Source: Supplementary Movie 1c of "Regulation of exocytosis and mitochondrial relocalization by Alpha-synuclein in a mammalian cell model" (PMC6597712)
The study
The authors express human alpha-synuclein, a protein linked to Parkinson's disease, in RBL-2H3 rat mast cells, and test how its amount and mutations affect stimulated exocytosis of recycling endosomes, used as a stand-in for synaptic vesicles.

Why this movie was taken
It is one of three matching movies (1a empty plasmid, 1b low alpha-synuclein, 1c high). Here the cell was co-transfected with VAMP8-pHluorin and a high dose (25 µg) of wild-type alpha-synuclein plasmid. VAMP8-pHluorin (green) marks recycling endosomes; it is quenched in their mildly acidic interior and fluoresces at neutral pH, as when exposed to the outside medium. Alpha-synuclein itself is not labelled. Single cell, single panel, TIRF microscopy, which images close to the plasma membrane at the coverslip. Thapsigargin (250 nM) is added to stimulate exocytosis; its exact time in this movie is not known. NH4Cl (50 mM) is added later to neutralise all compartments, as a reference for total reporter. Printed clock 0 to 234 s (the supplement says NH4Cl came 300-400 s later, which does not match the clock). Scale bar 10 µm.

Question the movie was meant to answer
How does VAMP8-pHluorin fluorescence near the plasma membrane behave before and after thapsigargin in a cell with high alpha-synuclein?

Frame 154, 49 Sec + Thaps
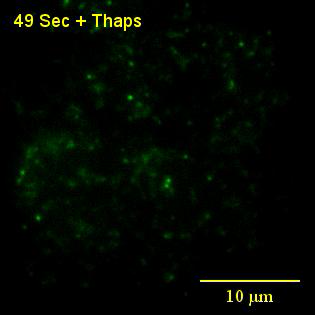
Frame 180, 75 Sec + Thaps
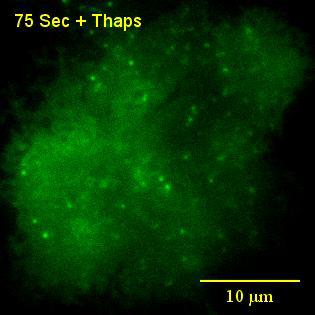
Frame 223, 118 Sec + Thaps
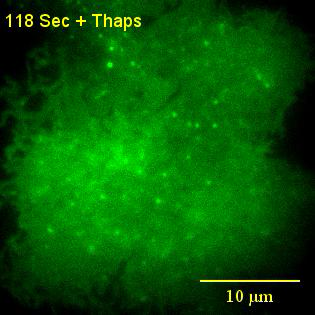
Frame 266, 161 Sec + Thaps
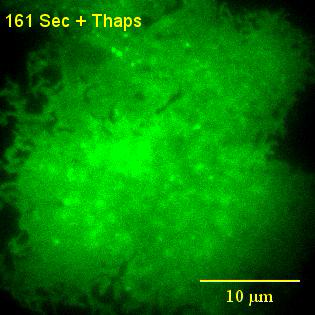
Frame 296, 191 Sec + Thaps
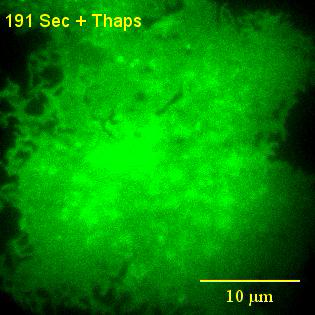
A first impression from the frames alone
A closed dark ring about 3 µm across forms around an earlier endosome site during the response. Seen: as diffuse VAMP8 fills the base, a thin dark outline encloses a disc whose interior is about as bright as its surroundings. It is faint from about 79-89 s, visible at 98-108 s, weak at 127 s, sharpest at 137-147 s and fading by 156-166 s. The ring surrounds the place where the upper-left endosome patch sat before the onset. The earlier notes mention narrow clefts but not this closed ring. Inference: a circular moat of membrane lifted off the glass, a ring-shaped adhesion or podosome-like actin structure that excludes reporter, or the rim of a large cup or fold. Because its contrast comes and goes while nearby clefts stay sharp, a focus change alone is a poor explanation. If it is a diffusion or contact boundary around a favoured fusion site, it would link cortical architecture to exocytosis.

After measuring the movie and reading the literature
A dark hook on the cell's underside
As a fluorescent membrane protein fills the underside of one mast cell, an open, hook-shaped dark line becomes visible beside a cluster of endosomes; it is most simply a groove in the underside that may well have been there before, not a closed ring formed by the response.

What the line is made of could not be tested: no movie carries a height, actin, adhesion or plain membrane signal. And all that follows about the hook concerns one structure in one cell.

When thapsigargin drives recycling endosomes to fuse, VAMP8-pHluorin lights up the membrane facing the glass. In the upper-left of this cell a thin dark line then stands out, in 7 of 7 averaged windows, with 8 of 12 sectors dark against at most 4 at random centres. The authors' Fig. 2c prints it without comment.

It is not a closed ring. The upper-right side carries almost no dark line, leaving a 2.9 µm gap in a 6.2 µm arc, and a tail branches from it. It is an uneven open hook among several clefts. Nor is it seen to form: it is there in the first frames with diffuse fluorescence and at frame 293. Contrast doubles, from 0.10 to 0.215, then halves. The straight cleft shares the mid-response dip; the late decline is the hook's own and is unexplained.

Did it exist before stimulation? The membrane is dark then, so endosomes give only indirect evidence. Of 47 endosome tracks near the arc before filling, 1 came within 0.2 µm of the line and 28 visited the strip 0.3-0.8 µm away. Light was also lower on the arc than beside it under all three drift offsets (p 0.0125 or less). Against this, the spot test for the arc fails without drift offset (p 0.12), and none of the other four lines passes it alone (p 0.06-0.30). The support is moderate and post hoc. In the control cell, dark clefts are also present after stimulation and two pits demonstrably predate thapsigargin, so synuclein is not needed for dark features of the base. The low-synuclein cell never fills and is no test.

I infer a groove or fold lifted from the glass, about 70% likely, and older than the stimulus, about 60%. Uneven basal membrane is established. Adhesion or actin excluding the reporter, and a groove deepened during the response, stay open. A diffusion barrier is unlikely, because the inside fills in step with its surroundings.

The first reader was right that endosomes sit within the curve: a spot was there in 147 of 147 frames scored. But enrichment inside is only borderline against random placement. This is mostly ordinary cell shape made visible by the reporter, with a weak lead that grooves border places where endosomes stay.

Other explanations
1. Adhesion or podosome-like actin excluding reporter (about 12%; untested). For: thin curved line that endosomes seldom reach. Against: open, branched, 3 µm wide, among straight clefts.
2. Groove made or deepened during the response (about 13%). For: contrast 0.10 to 0.215 from frames 179 to 253; no membrane image before onset. Against: visible in the first diffuse frames, pre-filling dimness on the line, cleft contrast also varies, endosome haze dilutes early contrast.
3. Diffusion barrier round a fusion site (about 3%). Against: inside fills with outside (frames 169-172: inside 46, left 60, right 37; 185-188: 88, 82, 96), and one side is open. Diffusion itself was not measured.
4. Focus, compression or display alone (about 2%). Against: sector null and printed Fig. 2c. Focus may add to cleft and bar changes (detrended correlation with sharpness 0.66, 0.68) but not the arc's (-0.20).

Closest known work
Nearest opened: PMC7443568 (passages). Same: says basal membrane has topography, citing electron, reflection and variable-angle TIRF microscopy, and that it can be mistaken for diffusion effects. Differs: other cell types, FCS and SICM, no groove beside endosomes. 
PMC6663088 (passages). Same: RBL-2H3 base curvature by polarised TIRF. Differs: receptor synapse on a bilayer, no VAMP8.
PMC1876815 (passages): footprint exocytosis in chromaffin cells represents whole-cell secretion; nothing on grooves in the passages returned.
PMC7070051 (abstract only): podosome ring with membrane invagination; lead for rival 1.
Left as new: only one hook-shaped example bordering an endosome patch.

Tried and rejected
Closed ring: failed on the upper-right side. Filling delay inside the arc: none. Focus as whole cause: arc does not follow sharpness. Endosome enrichment inside the arc: 3.6-fold, matched by 4.8% of random placements, borderline and post hoc. Spot avoidance as a property of all dark lines: not significant for the four others. 'Hook only, no dark lines in control': wrong, the automatic finder marks clefts in 1a, though it also marks lamellar-edge gaps there and arcs beside bright spots in 1c. Drift from the cleft crop was unstable early, so a median of three crops was used, and three offsets for pre-filling tests. NH4Cl movie frames are largely saturated. Supplement figure page could not be opened. First script failed.

